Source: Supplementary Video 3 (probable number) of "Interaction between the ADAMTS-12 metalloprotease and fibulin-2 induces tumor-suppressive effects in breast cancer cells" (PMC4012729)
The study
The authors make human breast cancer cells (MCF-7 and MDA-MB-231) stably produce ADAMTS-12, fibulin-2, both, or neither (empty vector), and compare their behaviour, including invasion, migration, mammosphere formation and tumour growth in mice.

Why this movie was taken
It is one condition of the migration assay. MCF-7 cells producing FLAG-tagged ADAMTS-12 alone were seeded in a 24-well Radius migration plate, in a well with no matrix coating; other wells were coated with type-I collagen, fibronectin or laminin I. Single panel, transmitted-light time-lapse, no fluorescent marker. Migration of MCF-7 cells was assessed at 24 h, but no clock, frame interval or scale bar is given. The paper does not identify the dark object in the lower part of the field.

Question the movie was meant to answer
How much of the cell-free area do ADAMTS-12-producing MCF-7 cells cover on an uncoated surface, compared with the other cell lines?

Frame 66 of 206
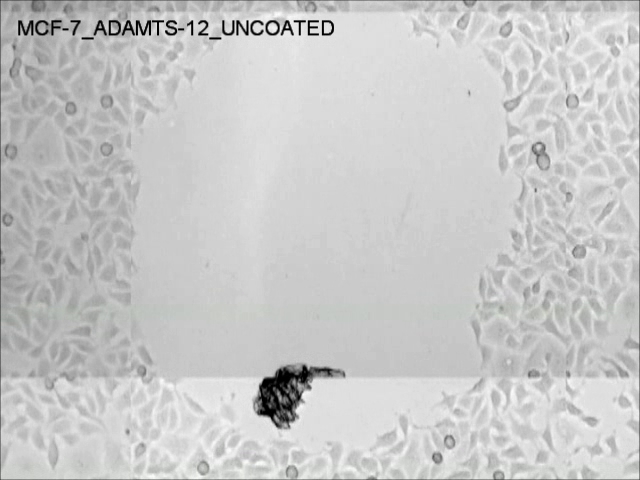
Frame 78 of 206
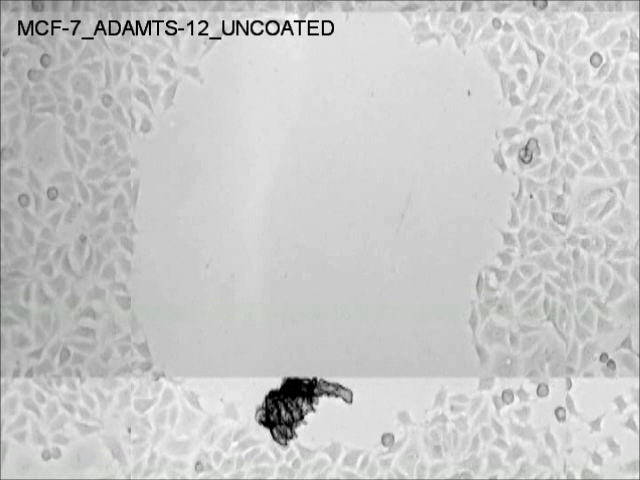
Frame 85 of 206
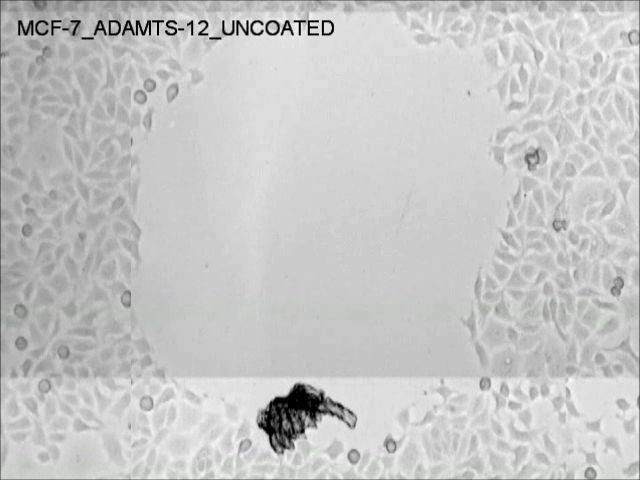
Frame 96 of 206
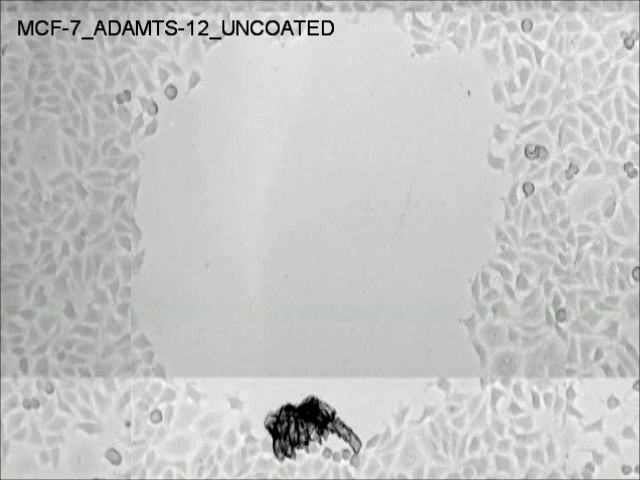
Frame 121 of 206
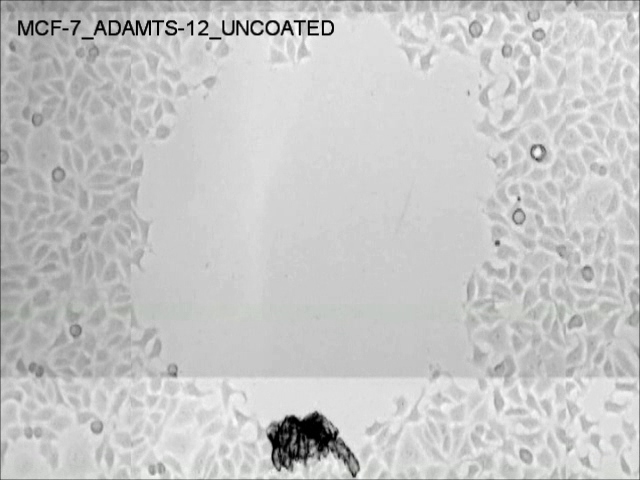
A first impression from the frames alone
A round cell persists as a bright-centred, repeatedly remodelled ring after folding together with a neighbour. Seen: a refractile cell and a round neighbour form a folded joint outline (76-96). A thick ring with a bright centre follows (100-129), then an oval with an inclusion (140-146), a dark lobed body (164-171) and a ring with bright compartments again (181-205). Established: ordinary mitosis in this sheet ends in two flattening daughters, and entosis is known in MCF-7, mainly without matrix. Inference: the sequence could be cell-in-cell uptake with vacuole maturation in an attached sheet, or a vacuolated dying cell. Return from the lobed state to a ring argues against simple steady breakdown.

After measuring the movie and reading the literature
A long-lived ring-shaped body among dividing cells
One abnormal bright-centred round body stays in the breast cancer cell sheet for most of the movie and keeps changing its look; it could be a swallowed cell or a dying cell stuck to its neighbours, and this kind of imaging cannot tell which.

What cannot be tested comes first: transmitted light without membrane, nuclear or death labels cannot say whether one cell lies inside another, and the one indirect test available, whether the body moves with the sheet, went against embedding (r = 0.26 and -0.02).

What is there is a real outlier, one body in one movie. Most dark round cells in this MCF-7 sheet are ordinary mitoses that round, split and flatten. This body is tracked over 126 of 126 non-duplicate frames, when the median dark object lasts 5. The ring states the first reader described are present: a centre brighter than background at 108-124, an inclusion by about 132, a dark lobed body at 162-171, and compartments to the end.

The history needs correcting. Refractile arcs lie at this site from the first frame, and one becomes the ring. The 'folding together' is largely a neighbour's mitosis: a smooth sphere at 64-73 divides at 75-82, one daughter spreads, and the other is lost against the ring. The lobed phase also begins with division: a cell above splits at 159 and at 162 a third small body appears with no separately visible mother. But divisions do not explain everything. By eye, 2 of 5 marked changes coincide with a division in contact; the switches of centre brightness at 100-102, 108 and 126-132 do not, and they are the largest. Of 3 adjacent divisions, 2 coincide with faster ring movement, and movement was also fast at 50-74, mostly before the first of them.

For cell-in-cell stand a flat outline around the ring at 108-130, the third body at 162, and a similar case in 1 of 5 other movies, the ADAMTS-12 well on collagen, where a cell with a ring-like inclusion divides and a ring persists. Against it stand the refractile start, the unseen entry and the uncoupled motion. I put cell-in-cell at about 45% and a stuck dying cell at about 38%. No matching ring was found in the 3 other uncoated wells, but 2 are softer in focus, so nothing follows about ADAMTS-12.

The source paper reports only covered area; its searched text, Figure 3 and supplement captions do not mention the body. If it is cell-in-cell, the kind is known: staged entosis in attached MCF-7 monolayers, also linked to mitosis. The only possible novelty, a vacuole reforming after its host divides, rests on one inferred division and one partial parallel.

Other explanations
1. Dead or dying cell on top of, or wedged in, the sheet: about 38%. For: refractile from the first frames; motion uncoupled from the sheet; a corpse-like persistent body in s008. Against: smooth bright-centred ring held over 108-124, apparently within one flat outline.
2. One vacuolated or swollen cell with no engulfment: about 14%. For: bright centre coming and going without any division in contact (100-102, 108, 126-132). Against: a flat outline seems to surround the ring; third body at 162.
3. Prolonged mitotic arrest: about 2%. Against: over 120 unique frames with compartments.
4. Imaging or compression artefact: about 1%. Against: continuous track.
The first reader's argument that return from lobed body to ring speaks against steady breakdown is weakened, because daughters overlap the ring when the lobed phase starts. It is not removed: other reversals (bright centre on, off and on at 100-108) occurred without a division in contact.

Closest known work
Nearest: PMC5624876 (passages read). Five entosis stages in attached MCF-7 monolayers, 13 cells filmed hourly for 80 h; inner cell shrinks, fills with vacuoles, leaves a remnant in the entotic vacuole. Same: line, attachment, long duration, round inner body. Differs: shown by electron and confocal microscopy; no host division with re-formation of a ring in the passages read.
PMC5505699 (passages read): mitosis-driven entosis, constitutive in adherent MCF-7; hosts more often multinucleated. Same: attached MCF-7, a division in contact. Differs: there the dividing cell is swallowed; here an already abnormal body is present and a neighbour divides.
PMC12524069 (passages read): entosis in fully adherent MCF-7, total entotic index 5.4%; fixed counts and drug tests.
PMC7822940 and PMC10907354: abstracts only. Krajcovic 2011 known only through citations in PMC5505699.
Left as new: at most the unproven idea that a vacuole passes through its host's division and reforms.

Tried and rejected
Own first conclusion that the body is reshaped mainly by dividing neighbours: withdrawn, since only 2 of 5 marked changes coincide and the largest centre-brightness changes do not. Counting rings as a test of ADAMTS-12 dependence: rejected, because focus and contrast differ and there is one well per condition. Local sheet motion as a test of inside versus on top: no coupling found, which goes against embedding but is not decisive. Dark area as a test of host rounding (307 px at 156, 487 at 160, 533 at 162, 300 at 166): confounded by an attached daughter of the upper mitosis. Searches for host division with a vacuole and for ADAMTS-12 with cell-in-cell gave no direct match.

